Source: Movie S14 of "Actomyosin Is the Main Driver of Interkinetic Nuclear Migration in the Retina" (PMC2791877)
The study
The authors film nuclei moving along the apicobasal axis of retinal neuroepithelial cells in living zebrafish embryos, and test what microtubules, actin and their motor proteins contribute to these movements.

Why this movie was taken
It is part of the description of actin in untreated (control) cells, here at 28 hours postfertilization. Red is H2B-RFP, which labels nuclei. Green is PaGFP-Utr-CH, a photoactivatable GFP joined to the actin-binding domain of utrophin; it reports filamentous actin, and becomes fluorescent only where it has been activated. A spot is activated with a 405 nm laser pulse, at 36 s according to the caption. Single panel; the first frame carries the labels "apical" (top) and "basal" (bottom), each beside a white curve. Frames are 6 s apart; the printed clock runs from 0 to 240 s (the caption says 6 min, which does not match). No scale bar is shown.

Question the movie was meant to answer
After local activation, where does the labelled actin go over time, and how does its distribution relate to the nucleus?

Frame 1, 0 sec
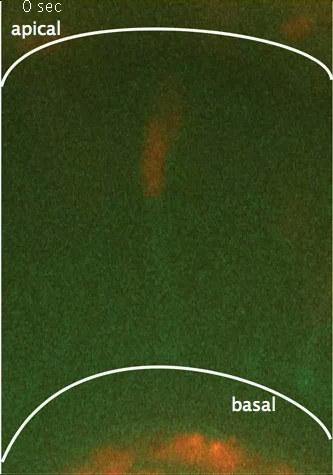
The retinal neuroepithelium is a single layer of slender progenitor cells, each stretching from the apical surface, which faces the pigment epithelium, to the basal surface, which faces the lens. Each cell's nucleus travels along this axis with the cell cycle: in this tissue nuclei are known to divide at the apical surface, while interphase nuclei lie mixed at all depths (PMC4309187). Actin filaments line the cell cortex, and with myosin they could squeeze or push a nucleus along so narrow a cell. The experiment will mark one pool of utrophin-bound actin and follow it. Because the probe can unbind and rebind, spreading signal could reflect probe exchange as well as moving filaments.

For now the actin pool is unmarked: PaGFP-Utr-CH is still dark, leaving a diffuse haze, very slightly stronger where this cell's basal process should run, with no cortical outline. H2B-RFP marks an isolated nucleus in the apical half of the epithelium, so labelling is sparse enough to follow one cell. It is drawn out along the apicobasal axis, as expected of an interphase nucleus confined in a thin cell, and is neither rounded nor at the apical surface as in mitosis. Its fainter apical extension may be an out-of-focus part or another nucleus. The labelled nuclei beyond the basal boundary probably belong to the lens. A single frame cannot show whether this nucleus is migrating.

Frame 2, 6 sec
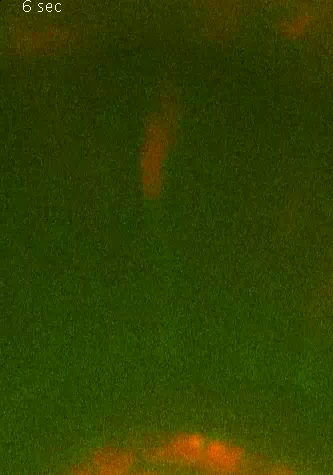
The cell holds steady over these six seconds: its nucleus keeps the same elongated shape and depth in the apical half of the epithelium, with no shift beyond the blur of its edge. This does not mean the nucleus is parked. An average apical run in this tissue is about 27 µm per hour (PMC4752345), less than a tenth of a micrometre in six seconds, so a slow drift would be invisible here.

The actin pool is still unmarked, as expected before the 405 nm pulse. PaGFP-Utr-CH shows no local spot or cortical outline around the nucleus, only the diffuse haze and its very faint strengthening along the basal process. The change in tone across the whole field is an imaging effect rather than actin assembly. The lack of signal says nothing about where filaments lie, because unactivated probe can be bound to actin and remain dark. This interval therefore serves as the baseline for later spread of activated probe.

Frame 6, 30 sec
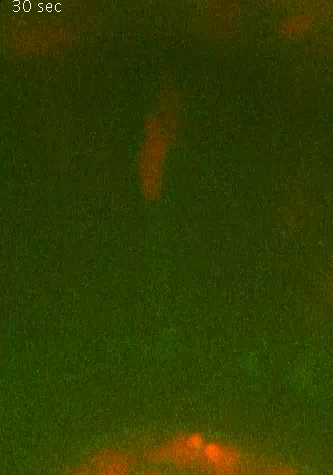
The cell makes no measurable progress along its axis before activation: after 24 s more, the basal end of its nucleus sits at the same depth and the nucleus is still elongated. Its slightly more curved outline is no greater than the frame-to-frame blur, so it is not evidence of cortical squeezing. With no directed run under way, the nucleus is probably in the slow, wandering part of interphase, though half a minute is too short to exclude a gradual drift.

The actin pool remains essentially unmarked, with no bright spot or cortical outline. The very faint streak of haze basal to the nucleus, present since the start, stays put where its basal process should run. Its steadiness makes weak fluorescence from probe in that process more likely than noise, but it is too dim to map filaments. The overall haze dims slightly, more likely from bleaching than actin loss. After the pulse, due at 36 s, only signal well above this level will count as marked actin.

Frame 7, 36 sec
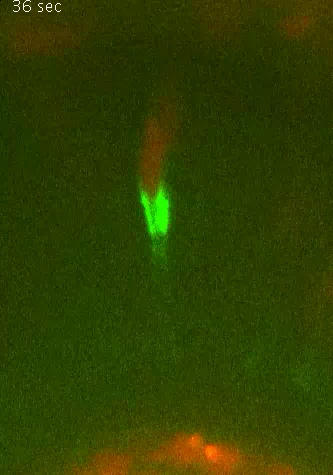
The 405 nm pulse has marked a pool of utrophin-bound actin just basal to the nucleus. The sudden appearance of signal within one interval is probe switching on, not filaments assembling. PaGFP-Utr-CH lights up two bands that flank the basal tip of the nucleus and converge into the basal process, with a dimmer core between them. This is what a cortical actin layer around a tapering cell would give in optical section. One band is broader and partly saturated, perhaps from an oblique section or uneven activation, so it is not evidence of stronger contractility on that side.

A much weaker signal already continues down the basal process, in line with the faint streak present before the pulse, which therefore probably did belong to this process. Unbound probe diffusing within seconds, or scattered activating light, explains it more readily than filament transport. The nucleus keeps its depth, so the marked pool starts directly behind its basal end.

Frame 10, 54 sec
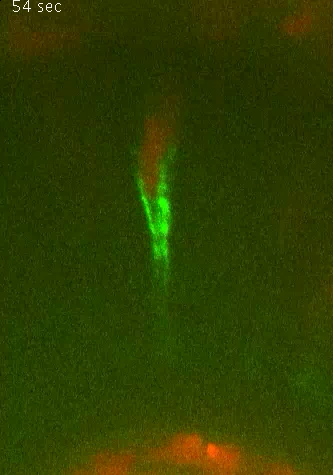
The marked probe is now redistributing along the cell cortex in both directions from the activated zone. Within 18 s PaGFP-Utr-CH extends apically as thin bands along both flanks of the nucleus, to about mid-nucleus, and strengthens basally into the process, where two edges can be made out. The original bands thin and dim as their neighbours gain signal, while the total along the cell does not fall, so the marked pool is spreading out rather than mainly bleaching. Over the nucleus there is only a faint haze, probably from cortex above and below the section, which fits probe held in the cortex around it.

Spread this quick and in both directions is most simply explained by probe unbinding, diffusing and rebinding to filaments already there; cortical flow or filament turnover could contribute but cannot be separated here. The broader band breaks into persistent bright patches, probably denser actin or uneven activation. The nucleus keeps its depth within the blur, so no nuclear displacement accompanies this spread.

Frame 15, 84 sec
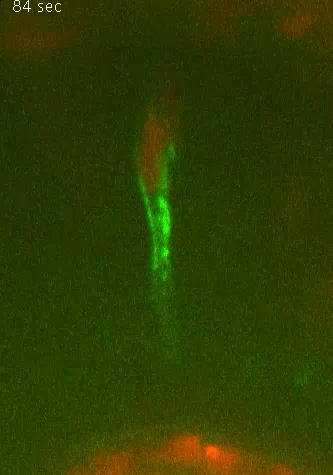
The marked pool keeps spreading along the cortex in both directions. The well-labelled zone of PaGFP-Utr-CH reaches further down the basal process, gradually over the 30 s, with both edges of the process resolved and a persistent bright patch on one of them. Beyond it, a much fainter signal has run most of the way down the process. The apical end of the broader band stays in place as that band narrows and dims, so the pool is lengthening rather than shifting as a block. Rebinding of exchanged probe still explains this, though some filament flow or growth remains possible.

Around the nucleus the thin flanking bands also strengthen and creep apically, so that faint signal now reaches the level of its apical end. A small patch on one flank becomes distinct, perhaps where cortical actin is denser.

The nucleus begins to move: its basal tip withdraws apically by nearly a tenth of the nuclear length, more than the blur, while the lens and the nuclei at the apical surface stay at their depths. Its apical end advances much less, so it is shortening as well as shifting.

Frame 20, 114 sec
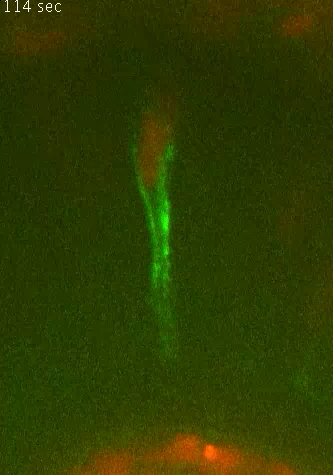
The marked pool continues to even out along the cortex, but the actin-rich spots holding the probe stay largely in place. PaGFP-Utr-CH fades gradually from both ends of the broad band, leaving a narrower patch at its middle. The smaller patch below it barely moves, while from about 96 s a spot stands out on the opposite edge of the basal process, further basally. This looks more like probe exchanging among existing filaments than a cortical sheet flowing basally. Slow filament turnover could also contribute to the fading, with a little bleaching. Faint signal now runs nearly to the basal boundary.

The flanking bands persist and become slightly clearer up to the apical end of the nucleus, so some probe is still reaching the cortex there.

The nucleus keeps edging apically: since about 54 s its basal tip has withdrawn by over a tenth of its length and its centre has advanced too, while the lens nuclei hold their depth. The progress is steady rather than jittery, but still short. The brightest marked actin does not follow, and the gap behind the nucleus widens.

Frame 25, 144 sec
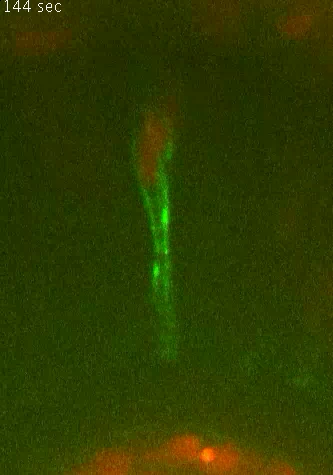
The cortical actin in the basal process is becoming patchier while the marked probe goes on spreading. PaGFP-Utr-CH on one edge of the process, diffuse at about 120 s, gathers again from about 132 s into a compact spot at the depth where a spot stood at 96 s. The brightest patch, on the opposite edge nearer the nucleus, shortens but stays at almost the same depth. Local gathering or bundling of filaments would explain this, as would faster probe loss from sparse actin between dense spots; a slight focus change could also sharpen them. A dim gap lies just above the new spot, though its abrupt upper edge falls on a compression boundary. The marked outline there has narrowed only slightly. Faint signal further basally strengthens and reaches the basal end, consistent with continued probe exchange.

The nucleus completes a short apical step by about 132 s and then stalls. In some 80 s its basal tip has withdrawn by about a fifth of its length and its centre has advanced about a seventh, with some shortening. If the epithelium is about 50 µm thick (PMC4752345), the centre moved at roughly 1 µm per minute, no slower than a published average apical run (27 µm per hour, same source), but far too briefly to count as one. A tilt could add to it. Thin bands still flank the nucleus, and the brightest actin stays behind.

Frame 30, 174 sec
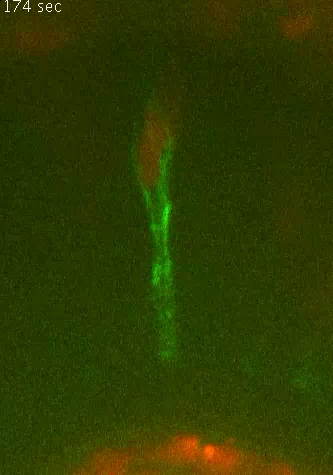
The cortical actin in the basal process is remodelling rather than settling into fixed foci. The compact PaGFP-Utr-CH spot spreads over about 20 s into a longer, dimmer patch reaching slightly further basally, while the opposite edge brightens at the same depth. The dim gap above evens out from about 156 s, mostly because the cortex above it fades. This weakens the idea at 144 s of dense, stable spots: that focus was short-lived. Filament turnover or a bundle loosening could disperse it, as could probe exchange or a slight focus change. The brightest patch also stretches apically along its edge while dimming, so signal is not simply flowing basally.

One band beside the basal half of the nucleus becomes broader and more continuous, showing that marked probe still reaches the cortex there. At the far end of the basal process signal nearly doubles and collects in a blunt terminal patch close to the basal boundary. This is probably the endfoot filling with marked probe, since the front goes no further.

The nucleus makes no further apical progress; its basal tip slips back slightly, keeping most of the earlier step. The movement therefore looks like one short displacement rather than the start of a sustained run, with the strongest marked actin still in the process behind it.

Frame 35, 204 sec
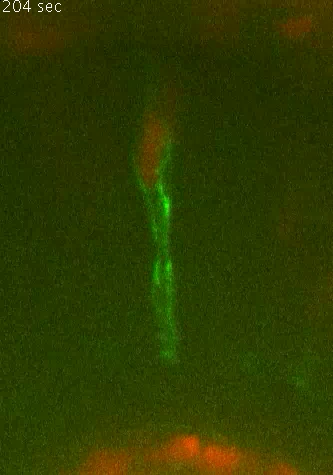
The cortical actin behind the nucleus is reorganising locally while the marked pool stays mostly in the basal process. PaGFP-Utr-CH in the brightest patch shifts apically along its edge by about a seventh of a nuclear length, losing its basal part and gaining signal at its apical side. From about 192 s a distinct strand joins it to the basal tip of the nucleus, closing much of the gap noted at 114 s. Local filament bundling or growth could do this, as could uneven probe exchange or a small tilt of the cell through the focal plane. The opposite edge dims.

Further basally, the patches on the two edges become a matched pair around a dim core, as expected of cortex in section. This depth has held an actin-rich patch for most of the time since about 96 s, so the site persists although its filaments rearrange. Just above the pair the marked outline has tapered by roughly a third since about 100 s, while the pair itself has kept its width. That could be a constriction, but fading of one edge would look similar, and contraction is not shown.

The nucleus holds its depth. Marked actin is therefore drawing closer to its tip after the nucleus stopped, without a visible push.

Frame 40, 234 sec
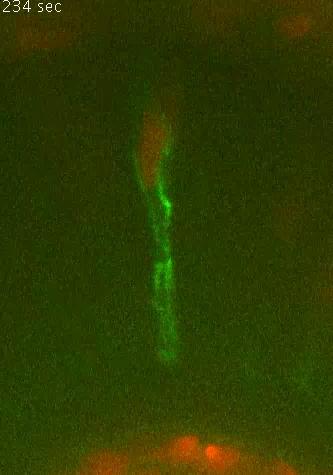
The cortical actin in the basal process keeps remodelling in place, with little further net spread of the marked pool. The paired PaGFP-Utr-CH patches become more even, and from about 216 s signal fills in across the previously dim core at their apical ends, persisting to 234 s. This could be actin crossing the process or cortex tilting into the optical section; a single plane cannot establish a ring. Above them, the narrow stretch is now marked mainly by an oblique strand running to one edge. It stays narrow without narrowing further, so a constriction remains possible but not shown.

The strand from the brightest patch to the nuclear tip persists and bends more sharply, so it is a lasting cortical feature. Thin bands still flank the nucleus, and a faint haze beyond its apical end, growing slowly over the past minute or more, may be exchanged probe reaching that side. The blunt basal end remains marked at the same depth, as expected of an endfoot.

The nucleus holds its depth. Nearly 200 s after activation, the strongest marked actin remains basal to it, but without sustained nuclear movement this shows association, not pushing.

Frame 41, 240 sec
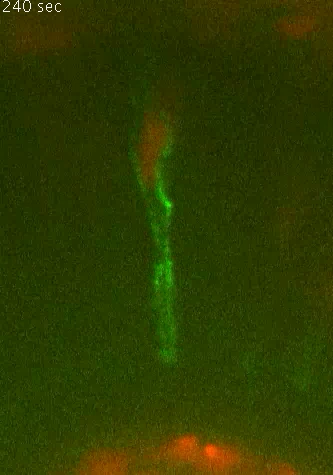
The cell's actin layout is essentially unchanged over these last six seconds. The bent strand by the nuclear tip and the paired PaGFP-Utr-CH patches keep their positions, so these sites outlast the small rearrangements within them. The bridge across the pair is nearly as bright as before; it stands out less because the core basal to it has brightened. Actin or tilted cortex therefore still lies across the process there, though this does not establish a ring. The blunt basal end advances no further, as expected if marked probe has reached the end of the process, though the process could instead leave the focal plane there.

The nucleus holds its depth, with thin bands still flanking it. By the end, probe activated just behind the nucleus has spread along the cortex both ways, remaining strongest basally. That places filamentous actin around and behind the nucleus. Probe exchange could account for most of the spread. The nucleus made only one short apical step, and this recording cannot show whether actin generated the force for it.

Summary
A retinal progenitor cell spans the epithelium, its nucleus held in a narrow sleeve of cortical actin that could in principle squeeze or push it. From 0 to 30 s, PaGFP-Utr-CH is dark apart from a trace in the basal process, and the elongated interphase nucleus sits still in the apical half. At 36 s, activation marks two cortical bands at the nucleus's basal tip. By 54 s, marked probe extends apically along both nuclear flanks and basally into the process. By about 84 s faint signal reaches the level of the nucleus's apical end, by about 114 s it nears the basal boundary, and by about 174 s it fills a blunt basal end. The bright zone fades as neighbouring cortex gains signal, with little loss overall at first, which unbinding, diffusion and rebinding would explain; filament flow or turnover may contribute. Between about 54 and 132 s the nucleus makes one short apical step: its basal tip withdraws by about a fifth of its length and its centre advances about a seventh. It then stalls. Meanwhile actin-rich patches in the process rearrange. After the step, the brightest patch shifts apically toward the nucleus, and a bent strand links it to the nuclear tip from about 192 s.

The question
The movie answers this partly. It shows clearly where the marked probe goes: from just behind the nucleus (36 s) both ways along the cortex (54 s), around the nuclear flanks, and down the process to its blunt basal end (about 174 s). Signal outlines the nucleus with only a faint haze over it, and the strongest signal stays basal (114, 174 and 240 s). That bias partly reflects where the probe was activated: GFP-UtrCH in another control movie of this study outlines whole interphase cells. The movie does not show whether filaments moved, because the probe can exchange; utrophin probes also label highly dynamic actin poorly (PMC10976963). Nor does it show that actin drives the nucleus. Its short step left the brightest actin behind, and that actin drew closer only afterwards.

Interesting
The nuclear step is steady and, assuming a 50 µm epithelium, runs at about 1 µm per minute, no slower than a published average apical run (27 µm per hour, PMC4752345). It could be a stochastic jump, a push from neighbours, or a brief actomyosin push followed by a stall. Confidence is high that the nucleus image shifted, low on the cause; part could be tilt. Fast z-stacks with labelled myosin, then myosin inhibition, would separate these.

Paired patches midway down the basal process lie at a depth that has been actin-rich, on and off, since about 96 s, and the marked outline just above them tapers by about a third by 204 s. They could mark a stable actin site, a constriction or contact with neighbours. Confidence is low to moderate; a membrane marker with myosin and junction markers would help.

The strand behind the nucleus bends sharply late on. It could be buckling cortex, local contraction or a neighbour pressing in. Confidence is low, since tilt through the focal plane could mimic it; membrane-labelled z-stacks would test this.

